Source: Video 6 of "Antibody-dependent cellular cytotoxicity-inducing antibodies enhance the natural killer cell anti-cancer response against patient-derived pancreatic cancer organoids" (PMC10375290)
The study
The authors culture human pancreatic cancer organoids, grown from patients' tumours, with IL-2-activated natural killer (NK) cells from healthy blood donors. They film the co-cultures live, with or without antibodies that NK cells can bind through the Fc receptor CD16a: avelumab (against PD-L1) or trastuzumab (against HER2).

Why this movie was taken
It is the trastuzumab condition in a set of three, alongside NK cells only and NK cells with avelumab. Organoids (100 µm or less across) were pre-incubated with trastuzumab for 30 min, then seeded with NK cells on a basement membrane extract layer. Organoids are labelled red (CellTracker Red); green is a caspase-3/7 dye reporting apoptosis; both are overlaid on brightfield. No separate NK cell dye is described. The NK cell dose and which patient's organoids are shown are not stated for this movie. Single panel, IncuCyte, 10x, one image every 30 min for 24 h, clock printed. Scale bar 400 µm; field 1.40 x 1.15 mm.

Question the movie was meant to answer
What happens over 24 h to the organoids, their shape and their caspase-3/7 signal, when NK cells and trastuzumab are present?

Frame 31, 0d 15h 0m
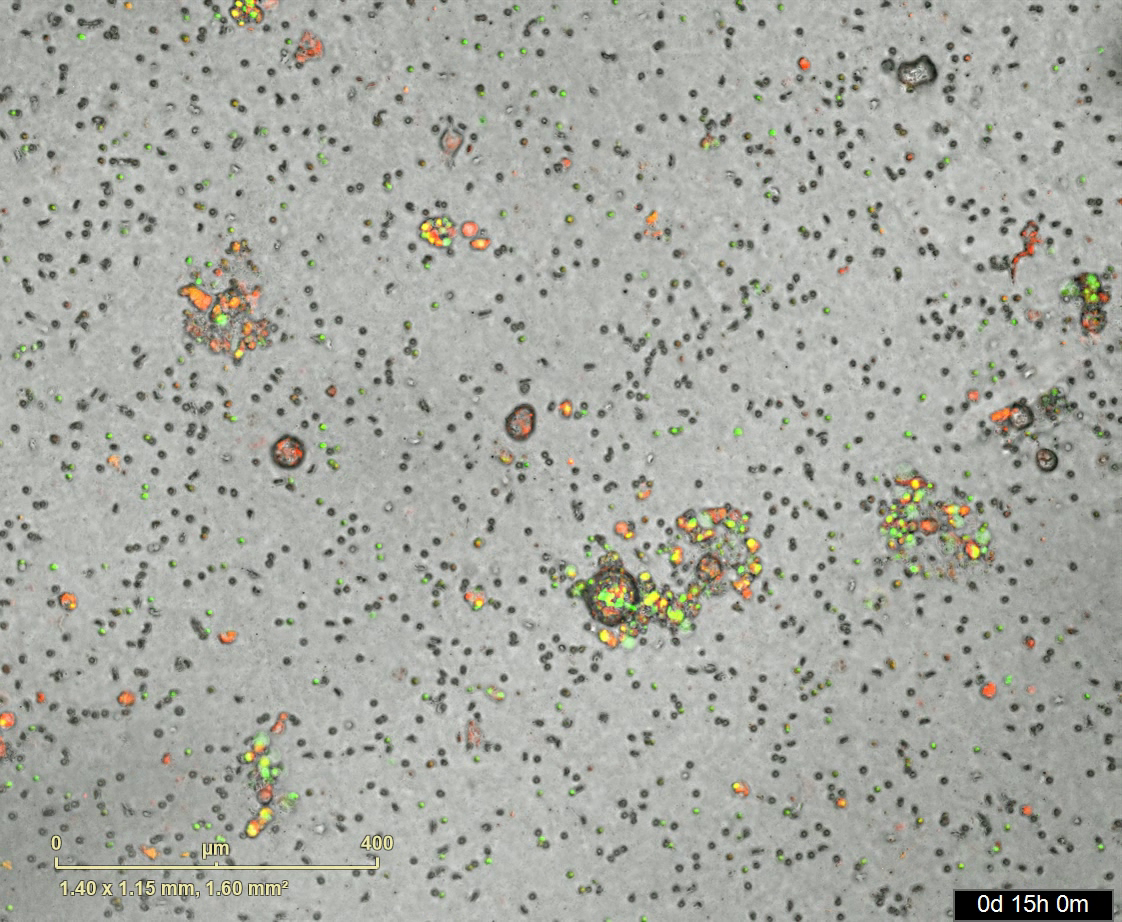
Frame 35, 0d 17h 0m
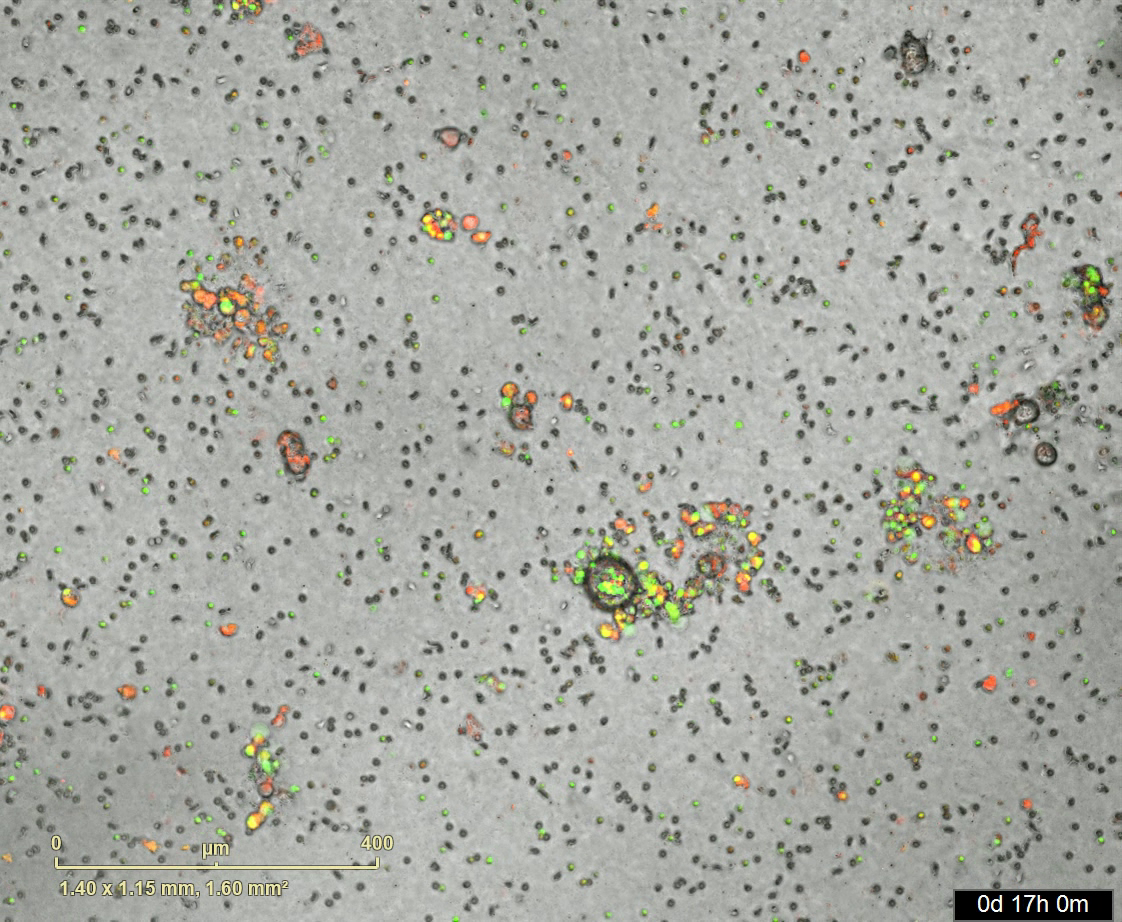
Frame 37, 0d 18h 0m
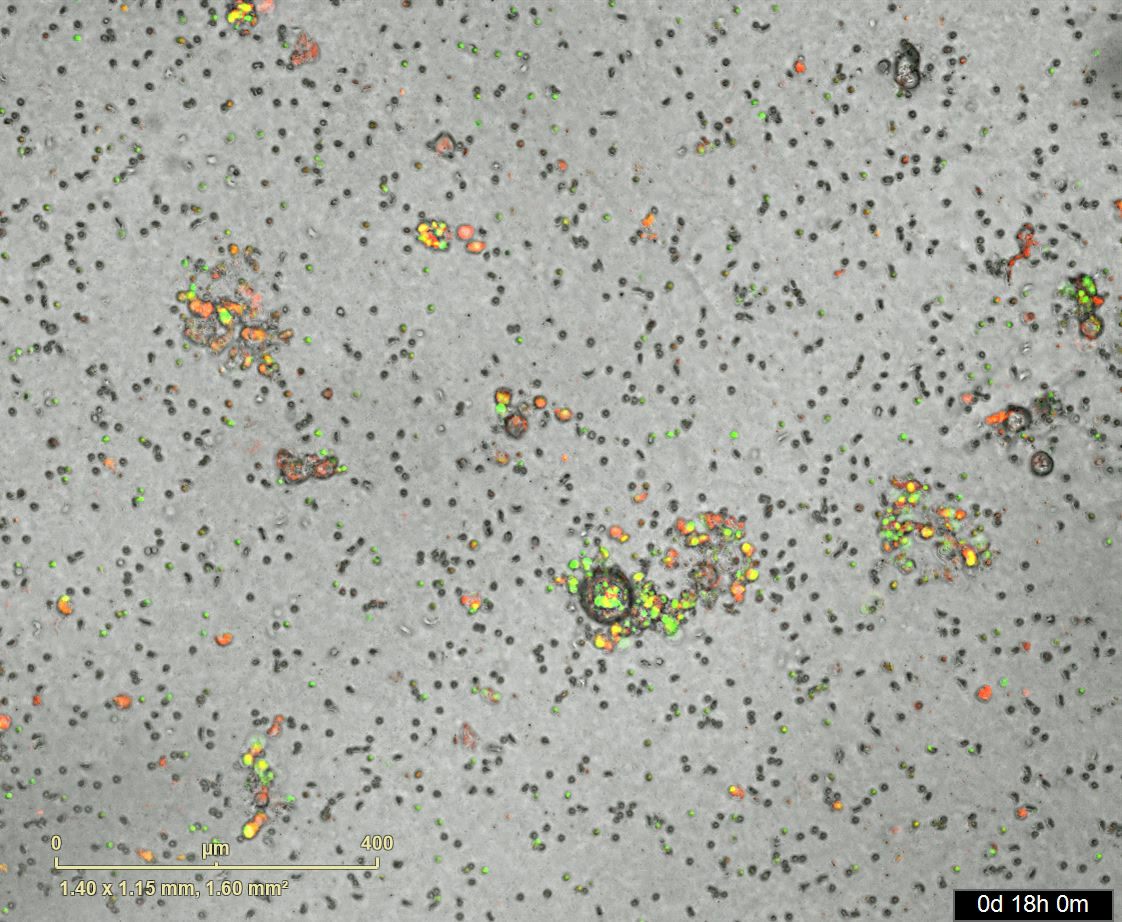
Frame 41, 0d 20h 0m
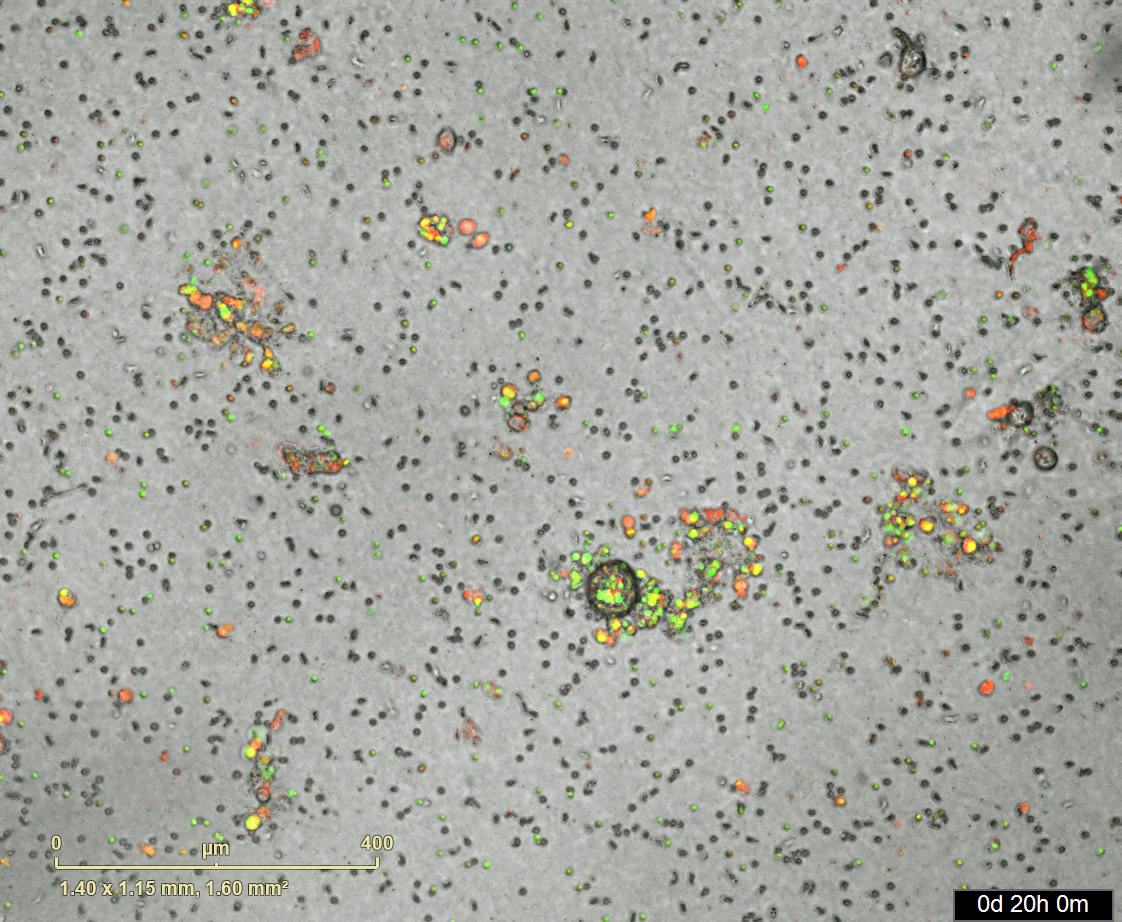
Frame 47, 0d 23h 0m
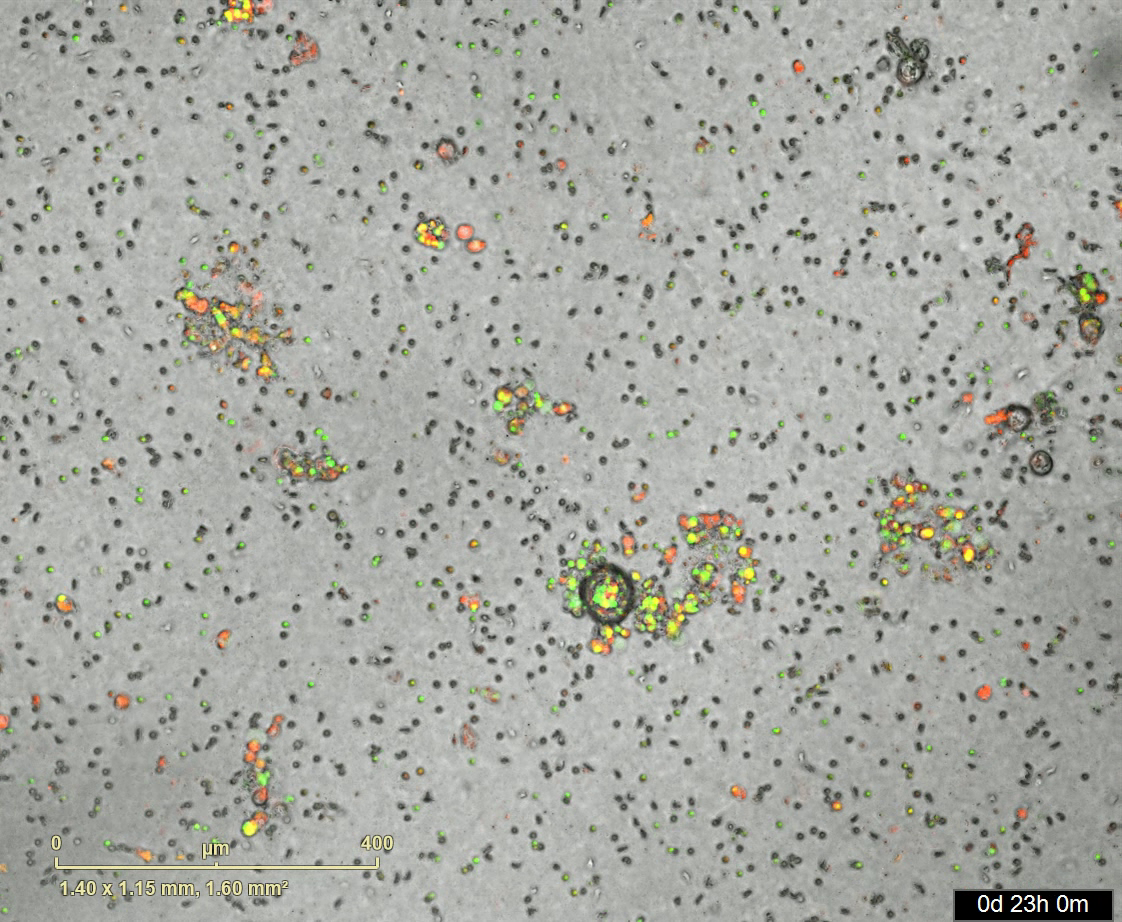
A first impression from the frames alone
Epithelial collapse precedes most caspase-3/7 signal by hours. Seen: both cysts lose their round form between about 15h and 17h while most of their cells are caspase-negative. Positive cells become common at about 18-20h in the right remnant and 21-23h in the left strip. Known: caspase-3 follows granzyme B within minutes in HeLa cells attacked by an NK line. Inference: loss of junctions or wall tension, rather than a first lethal granzyme hit, may start this failure, with apoptosis following detachment or later hits. Sublytic perforin, NK cytokines or interference with HER2 signalling are possible triggers.

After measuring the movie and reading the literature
Organoids fall apart before most cells signal death
In 9 of 11 tumour organoids followed as they broke up near natural killer cells, shape was lost before most cells showed a death-enzyme signal, but some signal appeared within about two hours each time, so the films do not show that collapse begins without a lethal hit.

The films cannot say what starts the collapse: they have no raw caspase channel, permeability dye, junction marker or NK label. What they show is an order. In 9 of 11 organoids traced through break-up in four movies, shape was lost before most cells became caspase-positive; in 2 of 11 signal came before or with it. These organoids were partly chosen for visible break-up and not scored blind.

Both cysts picked by the first reader fit. The left is round at 16.5 h, two-lobed at 17.0 h and a strip by 18 h. Strong signal rises from 19-20 h and reaches half of its final level about 4 h after breach. A looser threshold shows weak signal from 18.0-18.5 h, so its silent gap is 1-1.5 h at the shortest and depends partly on display and threshold. The right cyst distorts at 15.5 h, carries NK-sized cells at 16.0 h and has a bright green cell at 16.5 h. It had also been damaged before: it shrank at 2.5 h, positive material appeared at 3.0 h, and it rounded up again for 12 h. 'Hours' therefore holds for bulk signal, not for first signal.

The wider count points the same way. Some signal above baseline follows within about 1.5 h in 7 of the 9 shape-first organoids, some of it weak, and about 2 h in the other 2. Against a simple killing account, one avelumab organoid opens by 4 h with little signal until 9 h, and one NK-only organoid opens without a bulk rise in its box.

The order also occurs with NK cells alone and with avelumab, so trastuzumab is not required. Without NK cells, 8 of 10 organoids viewed keep a closed outline.

Ordinary progressive killing explains this best: a few damaged wall cells breach a small organoid and the rest die over hours. Spreading on the matrix is a real rival, since a Video 3 organoid becomes a largely caspase-negative sheet. Non-lethal loss of junctions is not excluded.

The paper reports disintegration, arrows the right cyst at 0, 12 and 24 h, plots well-level caspase without shape, and names shape as a future readout. The nearest paper opened describes layer-by-layer organoid lysis by HER2 CAR-NK cells. The timing is the only new part.

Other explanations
Main-cause shares, exclusive: progressive killing 60%, spreading 20%, non-lethal trigger 15%, HER2 blockade and other 5%.
1. Opening and spreading on the matrix (2D outgrowth), then killing of exposed cells, 20%. FOR: Video 3 no. 7 opens from about 4 h into a sheet largely caspase-negative to 24 h; 2 of 10 viewed no-NK organoids become ragged or spread; authors report 2D growth. AGAINST: the left strip forms in 1 h and is not a smooth thin sheet; 8 of 10 no-NK organoids keep a closed outline.
2. Non-lethal loss of junctions or tension (sublytic perforin, cytokines, proteases), then anoikis, 15%. FOR: weak early signal in the left cyst, about 2 h lag in two others. AGAINST: signal within about 1.5 h in 7 of 9; nothing measures junctions or permeability.
3. HER2 blockade by trastuzumab, below 3%. AGAINST: same order in 2 NK-only movies and the avelumab movie; trastuzumab alone leaves round organoids.
Measurement issue that may accompany any cause: display threshold, focus or dye delay. A looser threshold shortens the left gap from about 2-3 h to 1-1.5 h, so some of the gap depends on threshold. Gross defocus is unlikely since green neighbours stay bright.
Signal only from NK cells on remnants: unlikely, the counted rise is in red-bearing pixels, though overlap of an NK cell on a red cell cannot be separated.

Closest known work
Nearest: PMC12461661 (opened in part): HER2 CAR-NK-92 on mouse mammary organoids, 12 h, caspase-3/7 substrate, imaged every 15 min. Same: disintegration from the outer margin, read as layer-by-layer lysis, with rising caspase signal. Differs: CAR line, mouse tissue, no shape-versus-caspase timing in the passages read.
PMC8410835 (opened in part): delayed tumour-cell death after additive sublethal T-cell hits. Differs: T cells, melanoma, single cells.
PMC10375290 (source, opened): disintegration and caspase, no order.
Abstract openings only: PMC7686573 (granzyme B cleaves matrix), PMC9204536 (NK conditioned medium on colorectal organoids), PMC1828617 (serial NK hits enhanced by antibodies).
Left as new: the per-organoid order, shape before bulk caspase in 9 of 11 traced break-ups. Six searches found no paper stating it; that is a limited search.

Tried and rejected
Texture/redness mask merged NK cells and gave unstable areas; not relied on. The a check mask takes in neighbours or fragments after collapse, and its late output for the right cyst was cut off. Fixed boxes include static green neighbours and can lose drifting pieces (Video 4 no. 7). Threshold sweep went against a long silent gap in the left cyst. A universal rule is rejected: 2 of 11 traced show signal first or together; others turn positive while round; Video 6's large cyst and right-hand pair (viewed, not traced) turn positive before or with shape loss. Trastuzumab-specific cause rejected. An apparent transient in Video 5 no. 5 (160 px at 2.5 h, 10 at 3.0 h) may be a passing cell or focus.

